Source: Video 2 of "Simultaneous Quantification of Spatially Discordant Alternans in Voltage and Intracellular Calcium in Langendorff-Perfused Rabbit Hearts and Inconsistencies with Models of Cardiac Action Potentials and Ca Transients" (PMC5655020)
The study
The authors optically map membrane voltage (Vm) and intracellular calcium together in isolated, Langendorff-perfused rabbit hearts at 37 °C, and compare the recordings with a mathematical model of rabbit ventricular cells.

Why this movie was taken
It shows two consecutive steady-state beats at a series of pacing cycle lengths, with the stimulus at the apex; a companion movie has it at the base. Anterior view; blebbistatin suppresses motion. Dyes: JPW-6003 (voltage), Rhod-2 (calcium). Rows: Vm odd, Vm even, Ca odd, Ca even. Columns: pacing cycle length in ms, shortening left to right; printed labels run 300 to 130 (text says 350 to 140), with 13 labels over 12 columns, so alignment is uncertain. Signals are normalized; warmer colours presumably mean higher signal. Odd and even beats are each averaged over many cycles. Printed counter: 1 to 300 ms over 300 frames; camera sampling 2 ms. No scale bar.

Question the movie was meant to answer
How do voltage and calcium compare across the heart surface and between successive beats as the pacing period changes?

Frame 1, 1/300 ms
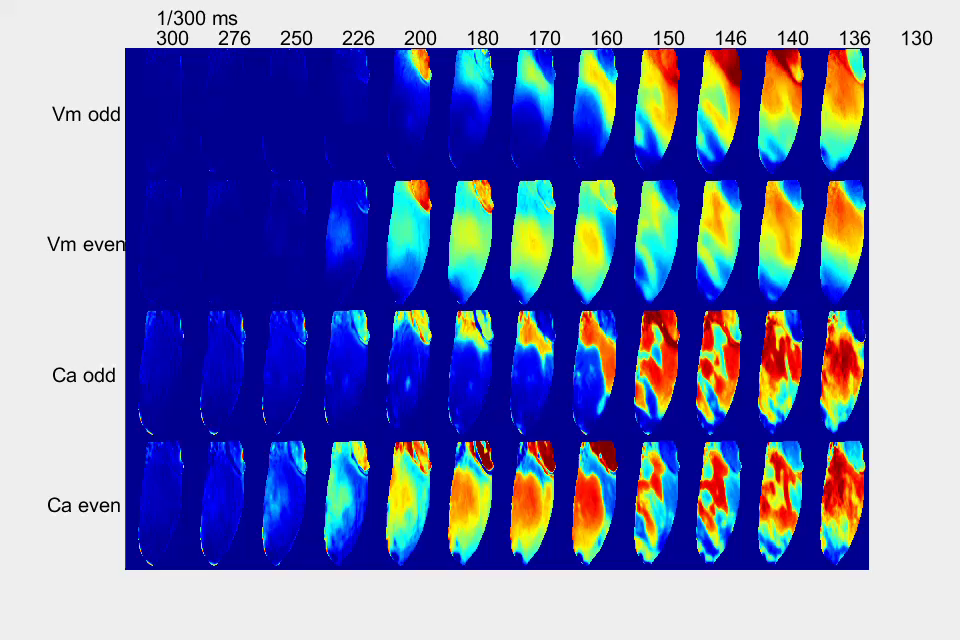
This is the anterior surface of a perfused rabbit heart, its ventricular myocytes coupled through gap junctions. Each stimulus, listed as apical, should launch a depolarizing wave; L-type calcium entry then triggers sarcoplasmic reticulum release, and SERCA and Na/Ca exchange restore diastolic calcium as potassium currents repolarize the membrane. Shortening the cycle probes what happens when these recoveries run out of time: alternans, in which action potentials or calcium transients differ from beat to beat.

At the longest cycles, the ventricle begins at rest, with JPW-6003 voltage and Rhod-2 calcium both near their minima. In the middle columns, recovery is incomplete and unequal: the mid-ventricle starts the even beat still partly depolarized and calcium-loaded, but starts the odd beat near baseline. Its preceding odd beat was therefore probably longer, with a larger or slower calcium transient. In the sixth to eighth columns, tissue toward the base shows the opposite calcium bias, suggesting spatially discordant alternans, although conduction delay also shapes these snapshots. At the shortest cycles, most of the ventricle is still repolarizing as either beat begins, and residual calcium is patchier than voltage. The apex is the most repolarized region, consistent with its having been excited first. The flap beside the base, probably atrial appendage, follows its own timing.

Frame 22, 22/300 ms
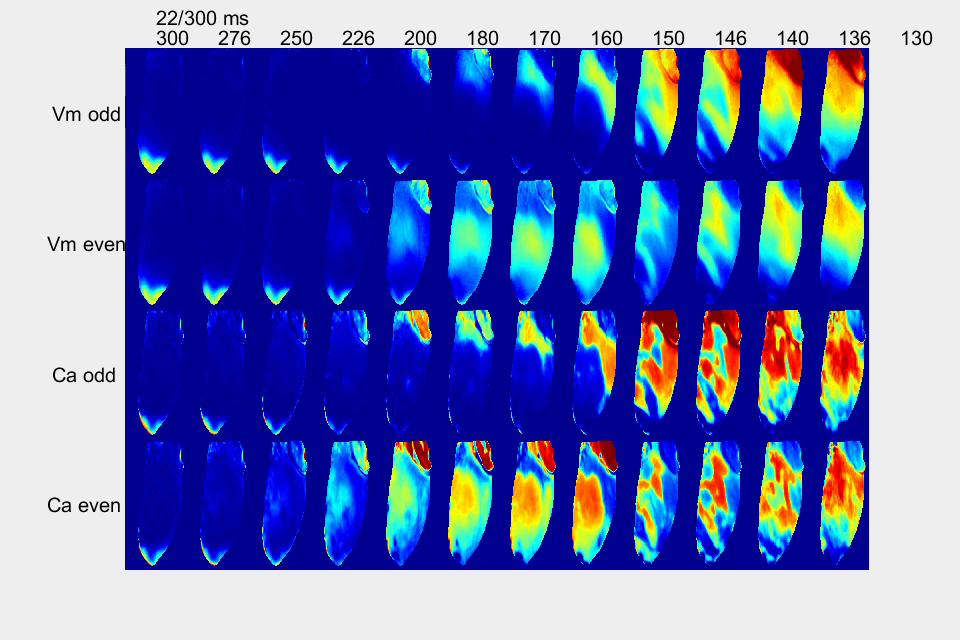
The stimulus has now captured the ventricle at the apex: at the longer cycles, JPW-6003 voltage rises from the tip in both odd and even beats, which supports the listed apical pacing. Regenerative sodium current presumably drives this front through gap junctions. Apical Rhod-2 calcium follows by about 7 ms, as expected if calcium entry triggers sarcoplasmic reticulum release.

The apical response looks progressively later toward shorter cycles and is barely visible or absent in the last several columns. Most of this is not biology: each column spans one whole cycle stretched to the same length, and after rescaling by the cycle length the apex of the five longest cycles activates at the same time, about 24 ms. Excitability and capture are therefore not measurably slowed there.

Meanwhile, the mid-ventricle is still finishing its previous beat in the middle even-beat panels. Voltage falls clearly while calcium stays relatively higher; in the fourth column voltage is nearly at rest but calcium is not, so calcium clearance outlasts repolarization. Where that tail remains, the new front will approach tissue that is probably still partly refractory. At the shortest cycles, the patchy calcium pattern persists and declines only modestly.

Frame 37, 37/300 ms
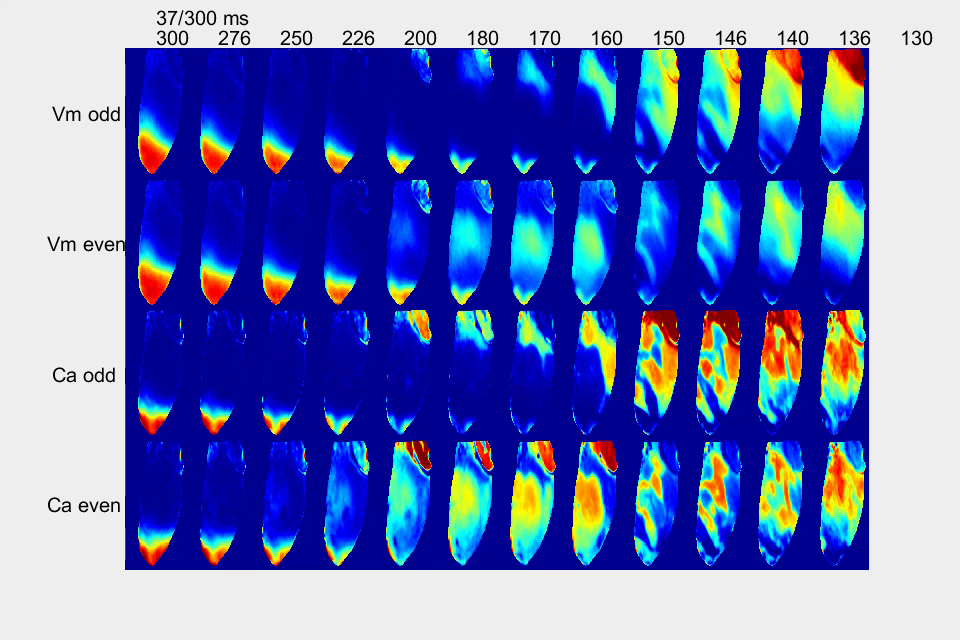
The ventricle is now carrying the new beat away from the apex. At the longest cycles, JPW-6003 voltage has peaked at the tip and filled roughly the lower third, leading along the edge opposite the appendage. Each depolarized myocyte presumably excites the next through gap junctions, with depth averaging making local upstrokes look slower than they are. Rhod-2 calcium follows over a smaller territory, consistent with release being triggered behind the voltage front.

As the cycle shortens, the front covers less of the ventricle on screen, mainly because those cycles are stretched in time. A faint apical upstroke also appears on odd beats in the ninth and tenth columns. In the seventh and eighth columns the apex looks as depolarized on even beats as on odd ones, but much of that signal is left over from the previous beat. The new even-beat rise is smaller, clearly so in the eighth, where the tip has gained about 4% of full scale against over 20% on odd beats. An incompletely recovered apex probably fires late there.

The mid-ventricle keeps repolarizing on even beats, and its calcium falls by a similar amount while remaining higher. The two shortest cycles still show little new apical activation.

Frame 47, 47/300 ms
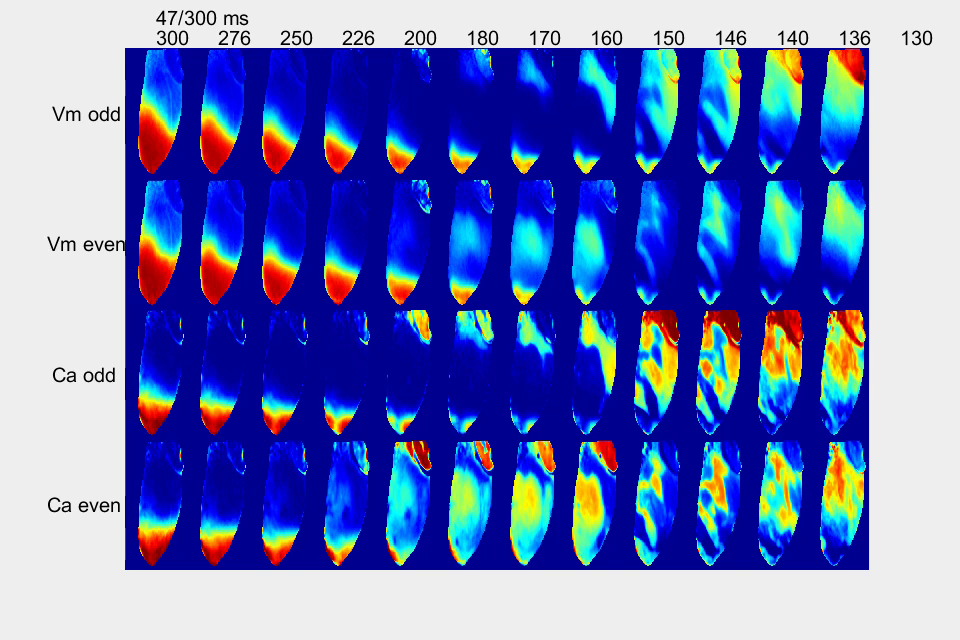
The wave is still climbing from the apex, and at the longest cycle it now occupies nearly half the ventricle along its leading edge. Ahead of this steep front, JPW-6003 voltage has begun rising faintly across the basal half in both beats, most clearly in the first column. That early rise probably comes from deeper muscle activated first, perhaps by way of Purkinje fibres, since the optical signal averages over depth; scattered light is an alternative. Rhod-2 calcium shows no matching basal rise and still trails behind the front.

The ninth and tenth columns now show a clear apical upstroke on odd beats and the eleventh a small one. Their later appearance mostly reflects the stretched cycles, so it does not by itself show slow activation. In the eighth and ninth columns, however, the apex rises later on even beats than on odd beats of the same cycle, a real beat-to-beat delay that incomplete sodium-channel recovery would explain. Calcium has barely responded there, as expected so soon after the upstroke.

In the even-beat mid-ventricle, calcium falls alongside voltage from the fifth to the eighth column, consistent with SERCA and Na/Ca exchange catching up. Only the fifth is close to electrical rest; in the seventh and eighth, calcium stays high, leaving less recovered tissue ahead of the wave.

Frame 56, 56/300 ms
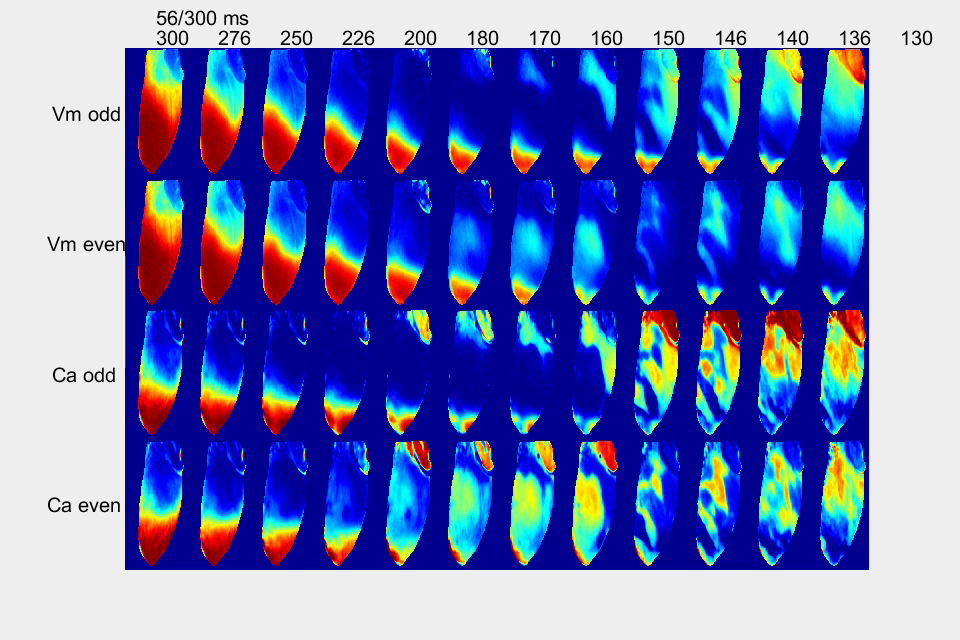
At the longest cycle, the basal ventricle is now depolarizing almost together, faster than the apical front could carry it. JPW-6003 voltage, faint there before, has reached intermediate to high levels while the steep front passes mid-ventricle: the front took about 24 ms from apex to mid-ventricle, but the base follows only about 8 ms later. The next columns repeat this early basal rise more weakly. This strengthens the case for deeper muscle or Purkinje fibres activating ahead of the surface; in other rabbit hearts, endocardial pacing near the apex gave nearly homogeneous upward activation, attributed to Purkinje fibres (PMC4400155). Light scatter may still contribute. Rhod-2 calcium now begins a faint rise above its front in the first column, so the earlier basal voltage probably is triggering release, with a delay.

In the shortest-cycle columns, even the twelfth now shows an apical upstroke. From the ninth to the eleventh it is stronger on odd beats, perhaps because the odd-beat apex had recovered better, while local calcium still barely responds. In the sixth to eighth, odd beats now lead, most clearly in the eighth. There, residual mid-ventricular depolarization keeps fading on even beats, and calcium fades with it from a higher level.

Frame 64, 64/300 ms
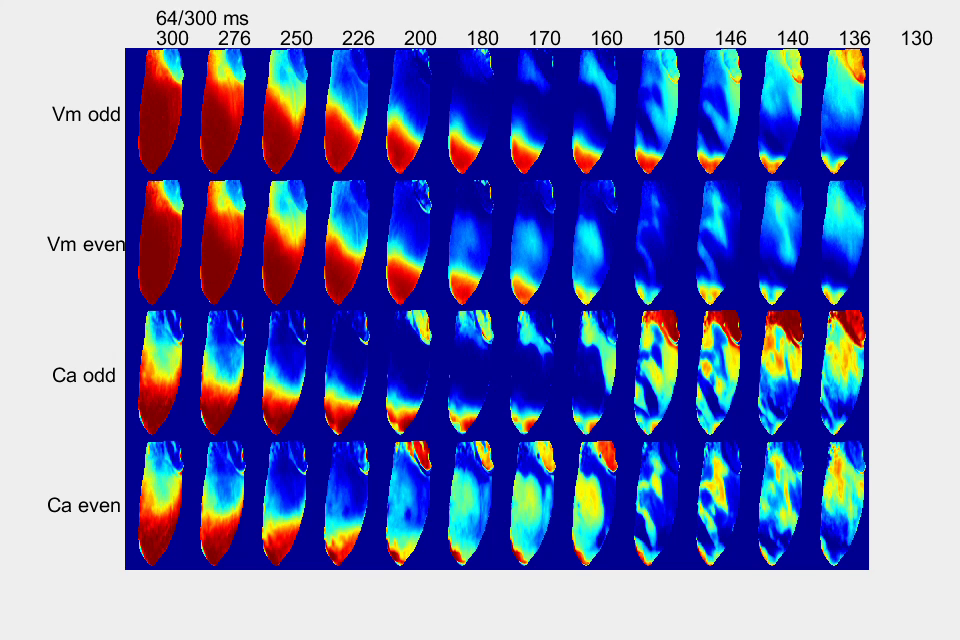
At the longest cycle, the ventricle has now almost completed activation. JPW-6003 voltage is near its peak from apex to base in both beats, because the early basal depolarization and the climbing front have merged. The appendage shows only a low step in time with the ventricle, probably ventricular light mixed into its signal, as expected if the atrial muscle is electrically insulated and not yet excited. Rhod-2 calcium is rising broadly across the basal half but is still only intermediate there, so release follows the upstroke even where depolarization spread almost simultaneously.

The second column is close behind, and the third now resembles the second one interval earlier, with the fourth starting its faint basal rise. Once the stretching of shorter cycles is allowed for, the first five columns run the same activation sequence with the same timing, so conduction is still keeping pace with the stimulus there.

In the seventh and eighth columns, the apical front now clearly reaches farther on odd beats. Even-beat waves face tissue still partly depolarized and calcium-loaded, where sodium channels are probably less available. In the ninth, the apex is mostly depolarized on odd beats but not on even ones, while the patchy calcium ahead barely changes.

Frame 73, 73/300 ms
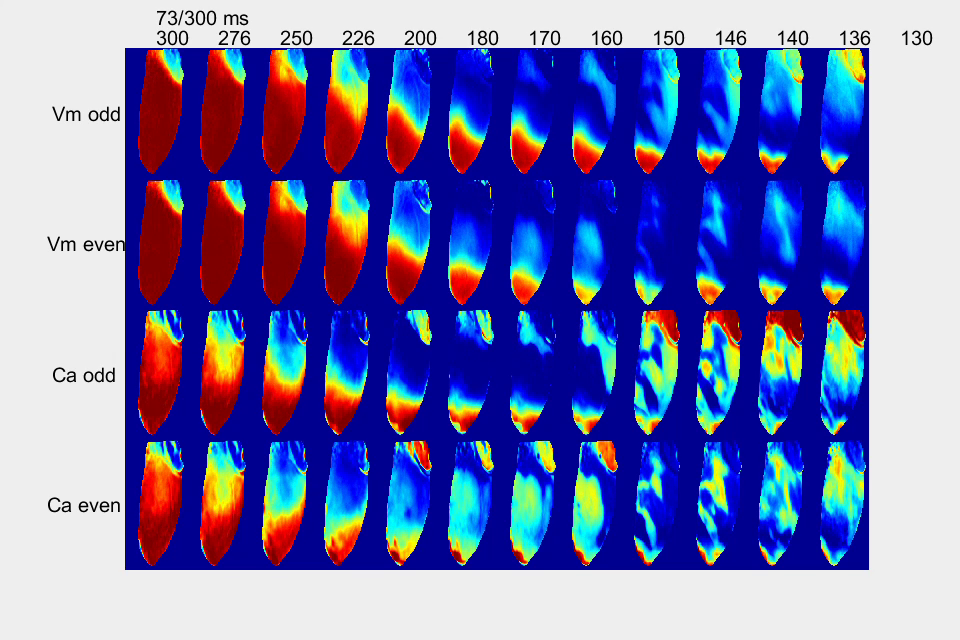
At the longest cycles, the ventricle is now converting completed depolarization into calcium release. JPW-6003 voltage sits on its plateau from apex to base in the first column and nearly so in the second, while basal Rhod-2 calcium climbs steeply, about 12 ms behind voltage. This fits L-type calcium entry recruiting ryanodine receptors across the base almost together. The third column now has a mostly depolarized base but only low-to-intermediate calcium. The fourth repeats the early basal upstroke, and the fifth begins it faintly.

In the fourth and fifth columns, voltage fronts reach similar heights on both beats, yet apical calcium is stronger on odd beats. Release therefore seems to alternate more than excitation there, probably because the sarcoplasmic reticulum or its release channels have recovered less before even beats.

In the seventh and eighth columns, voltage itself still spreads farther on odd beats. At the shortest cycles the apex is depolarizing on both beats, with calcium following behind it.

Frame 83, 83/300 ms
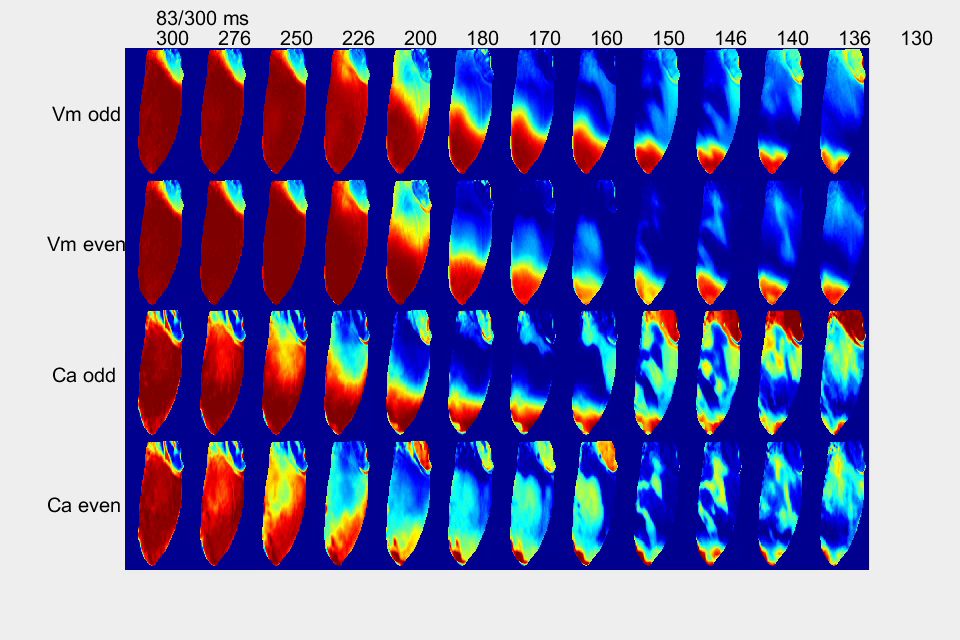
At the longest cycles, the ventricle is now completing calcium release during the voltage plateau. Rhod-2 calcium is near its peak from apex to base in the first column and high throughout the second, while JPW-6003 voltage there holds steady. The fourth column has finished depolarizing and begins basal calcium release. The fifth now shows the early basal upstroke in both beats, with little new calcium there yet, so the excitation-to-release delay repeats.

The third and fourth columns sharpen the case for calcium alternans: voltage is nearly equal on both beats, but calcium is lower on even beats, at the apex only in the fourth column but through the mid-ventricle in both. Sarcoplasmic reticulum refilling or ryanodine receptor recovery probably limits release before sodium-channel recovery limits excitation.

In the sixth to eighth columns, odd-beat voltage still leads, while the even-beat wave approaches mid-ventricle whose calcium remains elevated. In the twelfth column the even-beat apex, which started from a more recovered level, is now clearly more depolarized than the odd-beat apex, so the lead has passed to the opposite beat.

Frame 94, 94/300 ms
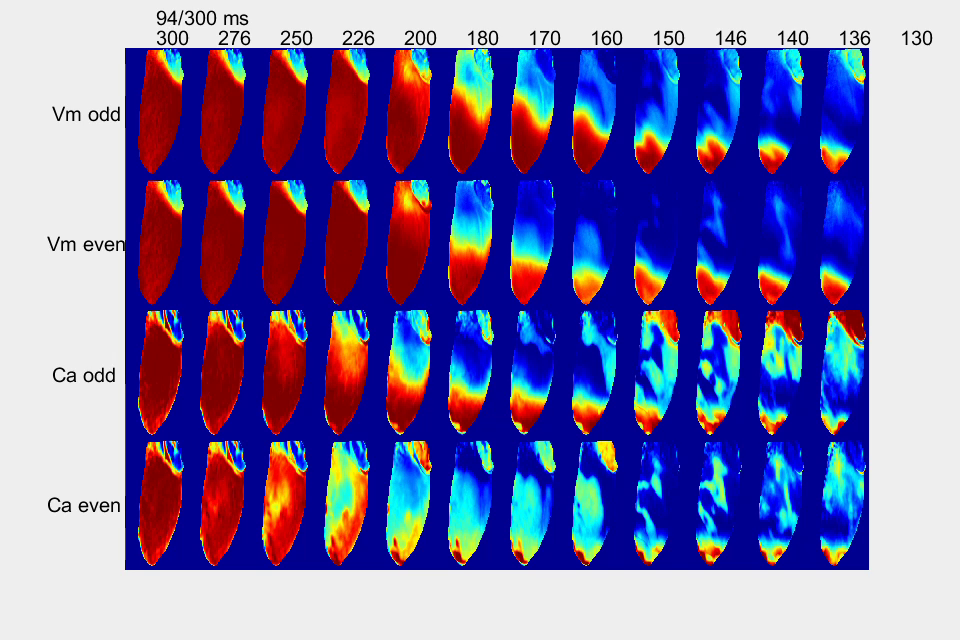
The ventricle is now separating full excitation from full calcium release. In the fifth column, JPW-6003 voltage has spread to the base almost equally on both beats. Rhod-2 calcium, however, rises strongly from the apex and climbs into the mid-ventricle on the odd beat, while the even-beat mid-ventricle barely exceeds its residual level. In the third and fourth columns, even-beat calcium stays lower and patchier than odd-beat calcium through the mid-ventricle, about half as high in the fourth, yet nearly keeps up at the base. The release deficit is therefore regional. A partly refilled sarcoplasmic reticulum or refractory ryanodine receptors would explain it, although the even-beat release could also be slower rather than smaller.

In the sixth column, excitation itself now differs: the odd-beat base shows the early voltage rise clearly, the even-beat base only faintly. Incomplete recovery after a longer preceding odd beat probably delays the even wave. In the seventh and eighth, odd-beat fronts still lead, and even-beat mid-ventricular calcium remains elevated. At the shortest cycles, the apical fronts are still advancing.

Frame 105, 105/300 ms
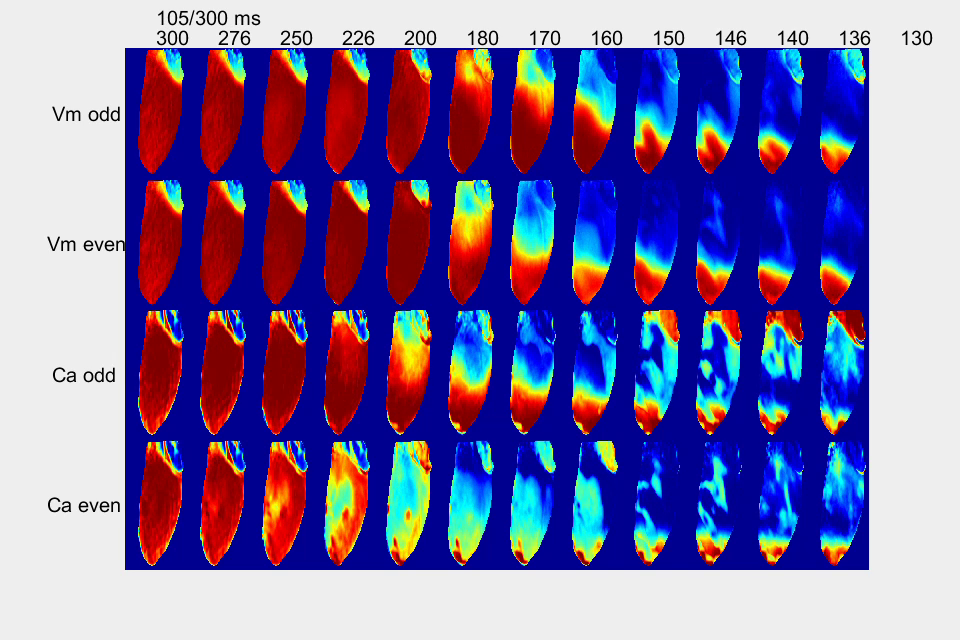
The mid-ventricle is now showing that its even-beat calcium release is smaller, not merely slower. In the third and fourth columns, odd-beat Rhod-2 calcium is at its peak there, while even-beat calcium has almost stopped rising at about 80% and 50% of that level, despite a fully developed voltage plateau on both beats. The even-beat base of the fourth column keeps rising toward its odd-beat level, so the deficit varies regionally. This favours limited sarcoplasmic reticulum load or ryanodine receptor recovery over failed excitation; in other rabbit hearts, release began to alternate before reticulum load did, pointing to receptor refractoriness (PMC8144333). The fifth column repeats the pattern: both beats are depolarized, but mid-ventricular calcium climbs strongly only on the odd beat.

In the sixth column, the even-beat base now joins the early JPW-6003 voltage rise, reaching the state the odd beat had earlier, roughly 5 ms apart once the stretched cycle is allowed for. Excitation there is therefore delayed rather than blocked. The seventh column begins the same odd-first sequence. The eighth's even-beat front still holds to the lower third, against over half the ventricle on odd beats, and meets tissue still calcium-loaded. At the shortest cycles the patchy calcium persists.

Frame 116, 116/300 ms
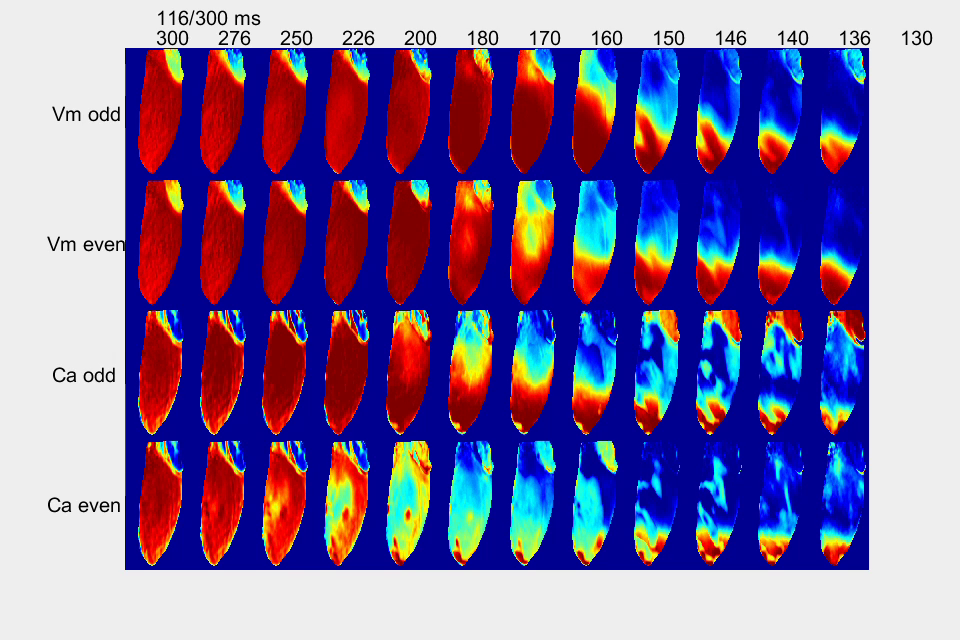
The even beat is now exciting most of the ventricle in columns where it triggers little calcium. In the sixth column, JPW-6003 voltage is almost complete on odd beats; on even beats the base is still filling, while the mid-ventricle has already levelled off a little lower than on odd beats. Rhod-2 calcium climbs clearly toward the base only on the odd beat. The even-beat release may still be due, but the fifth column, depolarized for longer, has barely gained mid-ventricular calcium on even beats while its odd beat nears peak. Even-beat calcium in the fourth has effectively plateaued, reinforcing reduced release.

In the seventh and eighth columns, even-beat voltage rises diffusely through the mid-ventricle and base while the steep apical front advances less. Deeper muscle has probably recovered and fired before the surface, although light scatter or electrotonic spread could contribute. The ninth column begins a similar even-beat rise. At the shortest cycles, calcium ahead of the fronts hardly changes.

At the longest cycle, the appendage depolarizes further on both beats, about 60 ms after the ventricular base, so its timing may be linked to the ventricle, perhaps by retrograde conduction.

